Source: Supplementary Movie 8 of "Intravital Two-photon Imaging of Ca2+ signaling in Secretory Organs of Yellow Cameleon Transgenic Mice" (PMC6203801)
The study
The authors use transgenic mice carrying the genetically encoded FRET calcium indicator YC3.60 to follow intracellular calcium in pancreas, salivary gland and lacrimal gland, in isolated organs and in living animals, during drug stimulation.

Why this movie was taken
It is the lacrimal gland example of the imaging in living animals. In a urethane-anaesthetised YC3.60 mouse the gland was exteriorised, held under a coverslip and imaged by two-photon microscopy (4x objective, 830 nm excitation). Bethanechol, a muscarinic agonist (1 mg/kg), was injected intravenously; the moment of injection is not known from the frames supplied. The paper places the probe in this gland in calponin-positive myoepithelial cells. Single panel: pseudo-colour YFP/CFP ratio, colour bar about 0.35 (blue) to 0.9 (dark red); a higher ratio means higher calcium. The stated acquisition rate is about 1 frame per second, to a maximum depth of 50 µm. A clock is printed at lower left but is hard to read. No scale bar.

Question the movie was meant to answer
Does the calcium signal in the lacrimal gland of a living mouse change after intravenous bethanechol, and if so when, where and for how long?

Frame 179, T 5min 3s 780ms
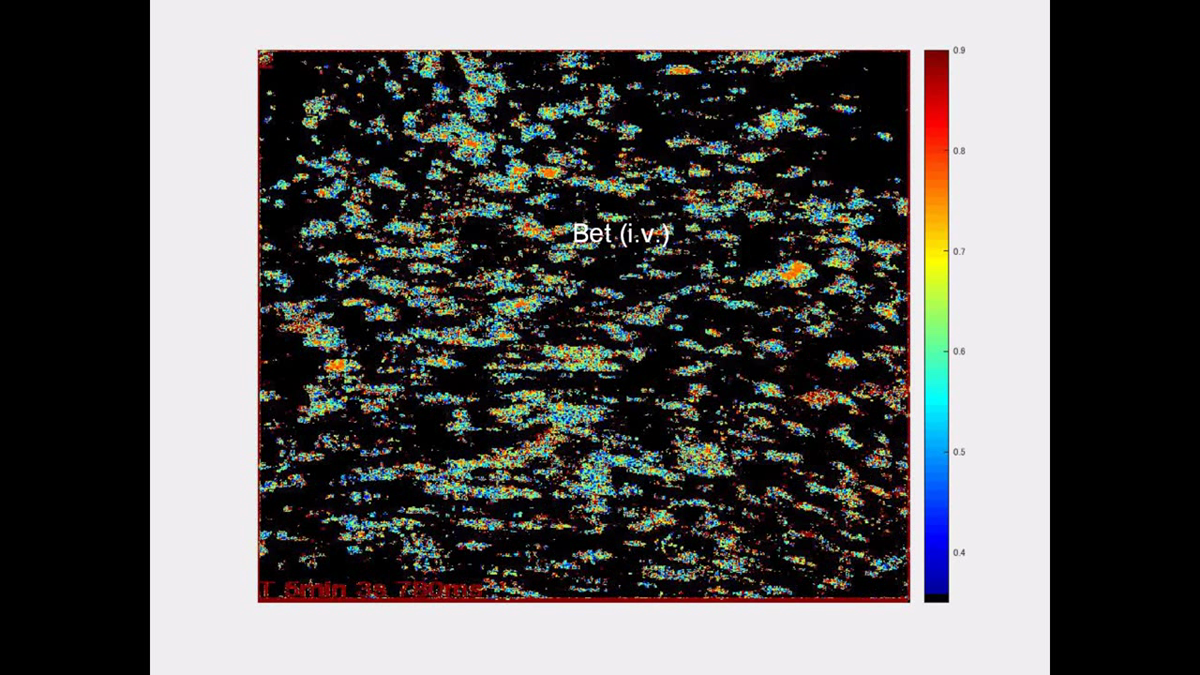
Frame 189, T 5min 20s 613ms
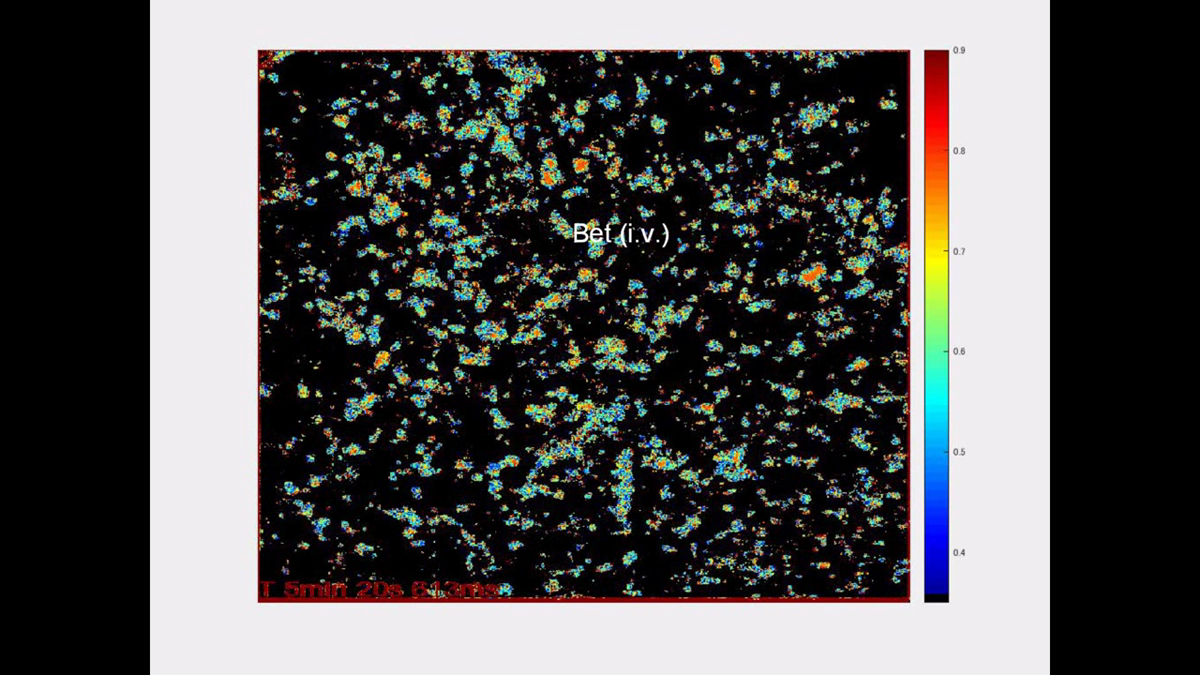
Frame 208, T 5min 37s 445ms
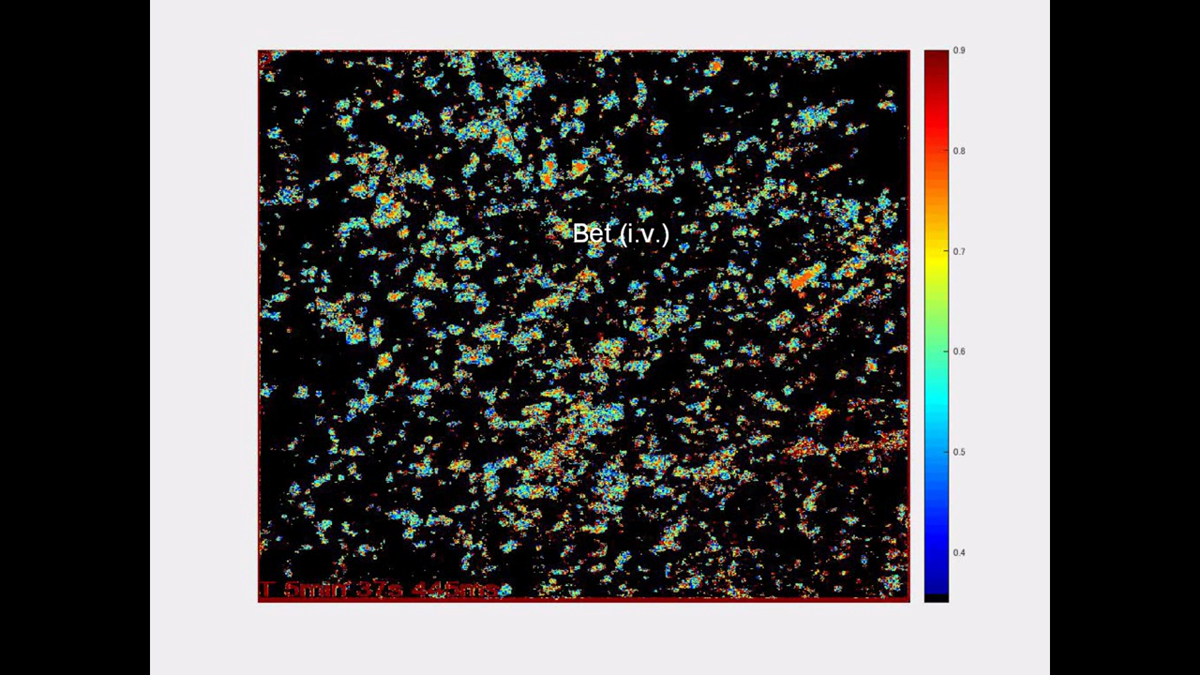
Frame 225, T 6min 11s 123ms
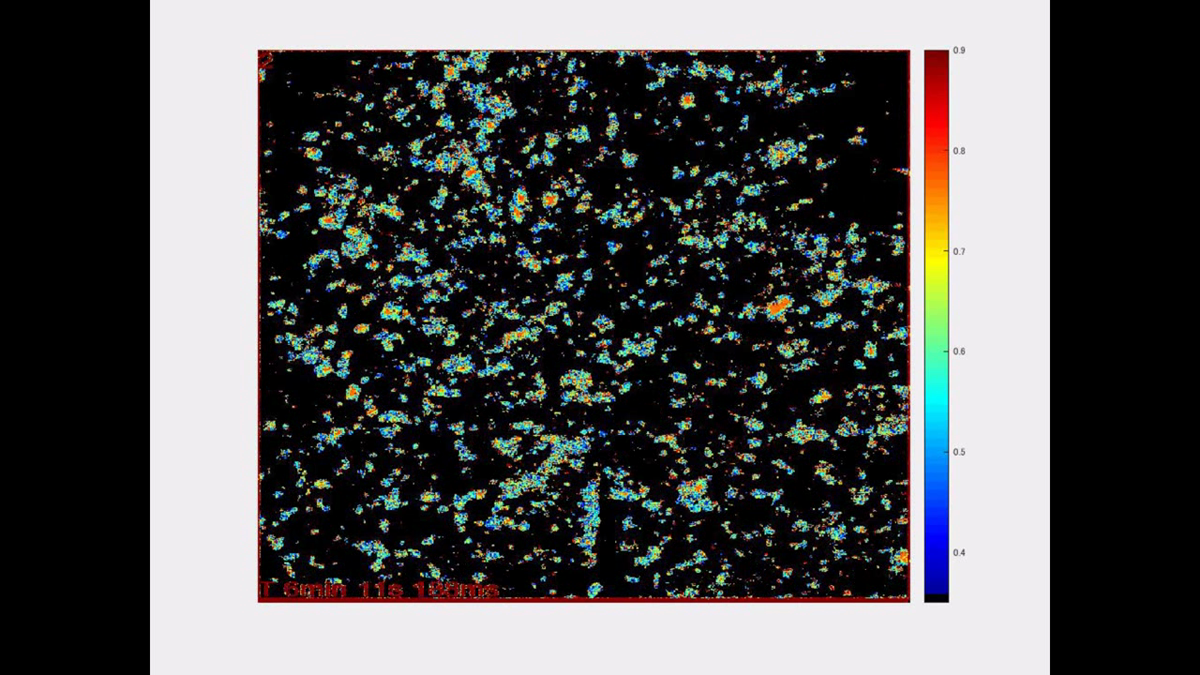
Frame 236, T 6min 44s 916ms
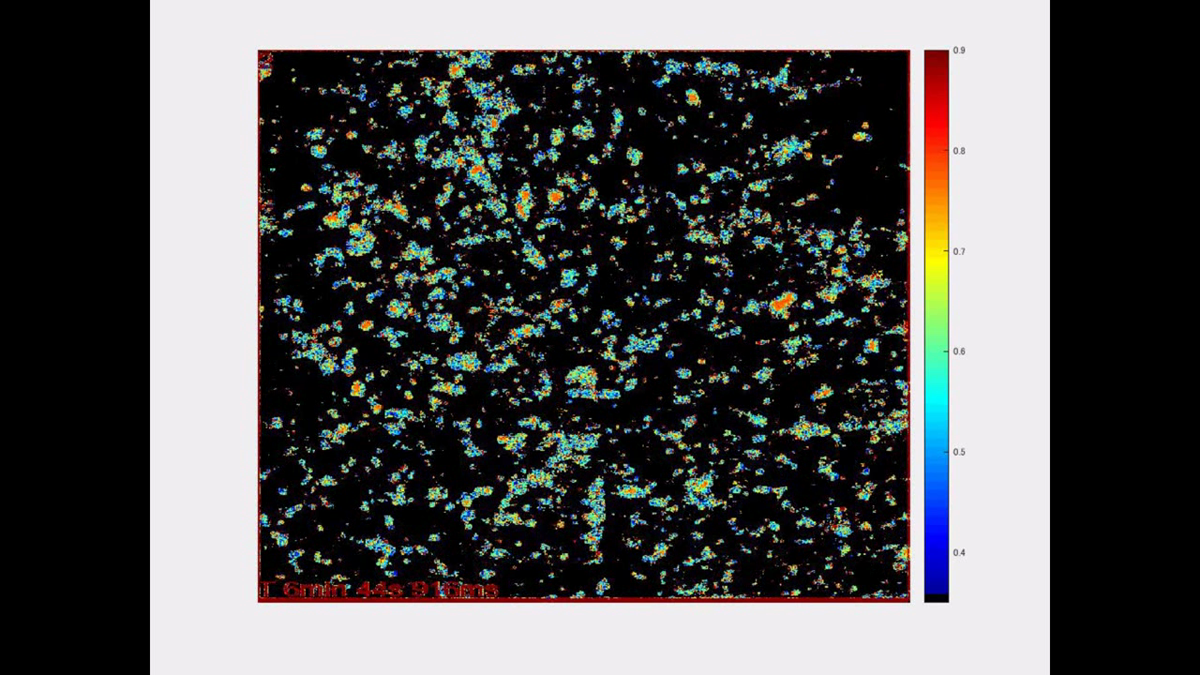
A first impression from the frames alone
The regional stagger may be scan timing: two brief calcium or motion bursts rather than one uneven minute-long response. The frames and notes show a repeated pattern. Smearing and the highest ratios are strongest in the lower and right tissue at 5 min 4 s, and at 5 min 20 s the rise is clear in the upper, left and central gland but slight at the lower right. The same sequence recurs from 5 min 37 s (lower right strongest, upper part more compact and less raised) to 5 min 54 s (upper left and centre raised, lower right near rest). The typical ratio also alternates: 0.63, 0.61, 0.62, 0.60. Inference: if each 17 s update is one slow top-to-bottom scan, the bottom of one image and the top of the next are neighbours in time. One burst at that boundary would then give this spatial pattern. The minute-long patchy response would become two shorter bursts about 33 s apart, perhaps muscarinic calcium oscillations shared across the gland, or two body movements. The left-right difference is not explained by row timing and needs tilt, rotation or real heterogeneity.

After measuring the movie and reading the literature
Uneven gland response may be a timing artefact
After the drug, one corner of the tear gland seemed to brighten, fade and brighten again while other parts stayed raised; the likeliest reading is that each picture mixes 17 seconds of moving tissue, but the tests that could prove this are incomplete.

Not tested, and not testable on these files: plane and line times, single depth planes, a calcium-insensitive channel, gland tilt. The account below is the best supported, not proven.

After intravenous bethanechol the lacrimal ratio rises, and the stagger is in the pixels. The movie is 36 updates about 16.87 s apart. From 5:04 to 5:54 the lower-right quadrant reads 0.705, 0.638, 0.755, 0.628, against 0.632 ± 0.005 before. That on-off course appears in 1 of 4 quadrants: both left quadrants stay raised, and the upper right declines. A stricter decode of few pixels showed one smooth hump in the mean.

The slow row-scan idea is unlikely. The Methods describe a depth stack. At 5:04 cells are streaked and rows match many positions: width 33 px, against 24 in the displaced 5:20 update and 15 in a simulated slow raster. An update is more likely a flattened stack, although 11 planes at 1 s do not quite make 17 s.

Tissue displacement offers a clock inside each update. At 5:04 the upper left sits near its old position while the right is about 0.6 of the way to the new one, and blocks further along have higher ratios (r = 0.59, 21 blocks). At 5:37 the same appears (r = 0.85), but largely from three right-edge blocks. The order holds in 2 of 4 displacements read; it fails at 7:19 and 7:36. A timing axis explains at most 34% of the ratio variance, and its reverse fits as well. Within-update timing is therefore a probable, not demonstrated, cause of the stagger.

Two calcium bursts are less certain still. Both strong lower-right rises fall in smeared updates. The 7:19 displacement also raised the lower right by 0.03, against 0.07 and 0.12 at drug time, so motion can account for part. Two other late displacements gave no clear rise, and unsmeared upper-left interiors were raised at 5:20, so some calcium signal is likely. Whether calcium moved the gland or movement altered the ratio cannot be ordered.

Neither the salivary nor the pancreatic movie alternates (0 of 2), but they are weak controls. The paper plots one peak (Figs 5E, 6D). By eye its '15 s' panel is the smeared 5:37 update.

Conclusion: in this one movie the lower-right stagger should not be read as cells peaking tens of seconds apart without raw stacks. Timing plus movement is the likeliest cause; real regional differences remain open.

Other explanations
1. Slow row-by-row scan (first reader's mechanism). For: displacement increases down the image. Against: a larger left-right gradient, streaked cells, broad row matches and the stack in the Methods. The simulation tested only one form of slow scan; heavy line averaging was not simulated. 7%.
2. Real regional differences, the lower right responding in two pulses and the left in one sustained rise. For: only 1 of 4 quadrants is on-off; a reversed axis fits equally well; the clock fails in 2 of 4 readable events. Against: the two lower-right rises fall in the two smeared drug-time updates. 25%.
3. Movement or projection alone raises the ratio. For: 2 of 2 strong lower-right rises fall in smeared updates; the 7:19 displacement also raised the whole-field median to 0.637 from about 0.623 before and 0.624 after, and the lower right to 0.665. Against: later displacements at 7:36 and 8:09 gave no clear further rise (1 of 3 later events rose); the 7:19 rise of about 0.03 is smaller than 0.07 and 0.12; unsmeared upper-left interiors were raised at 5:20 (0.646 against 0.609-0.622 before). 30% as main cause of the lower-right rises.
4. Calcium drives contraction, which displaces the tissue. Consistent, but order cannot be resolved.
These overlap and need not sum to 100%.

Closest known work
Nearest: PMC6203801 (source, opened): the same recording, reported as one transient.
Nearest on mechanism: PMC7187339 (passages opened): reviews motion artefacts in intravital multiphoton imaging, including stacks. The kind of artefact is therefore known; what is left as new is only its likely effect on this movie and on the '15 s' panel of Fig. 5E.
PMC10657463 (passages opened): cholinergic myoepithelial contraction moves human sweat glands ex vivo; another gland, stacks every 30-40 s, no ratio bursts in the passages read.
PMC8458779 (passages opened): muscarinic calcium responses in cultured rat lacrimal myoepithelial cells; cites the source paper for in vivo evidence; no 34-s pulses in the passages read.
PMC7318612 (abstract only): z-motion corrupts activity signals in neuronal imaging.
PMC8626846, PMC6028591 (abstracts only): oxytocin-driven lacrimal myoepithelial contraction.

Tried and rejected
Strict colour decode: smooth hump, too few pixels, replaced. A row-correlation script returned no output and was rewritten. Displacement clock at 7:19 and 7:36: failed (r = 0.15, 0.04); at 8:09 and in the still control at 6:28 the output was cut off before the correlation, so the null control was never read. Some bottom-row block matches locked onto the printed clock or border and are unreliable. Axis scan of ratios: cannot tell a direction from its reverse. Numeric matching of Fig. 5E to frames: attempted, but the file listing returned nothing, so matching is by eye.

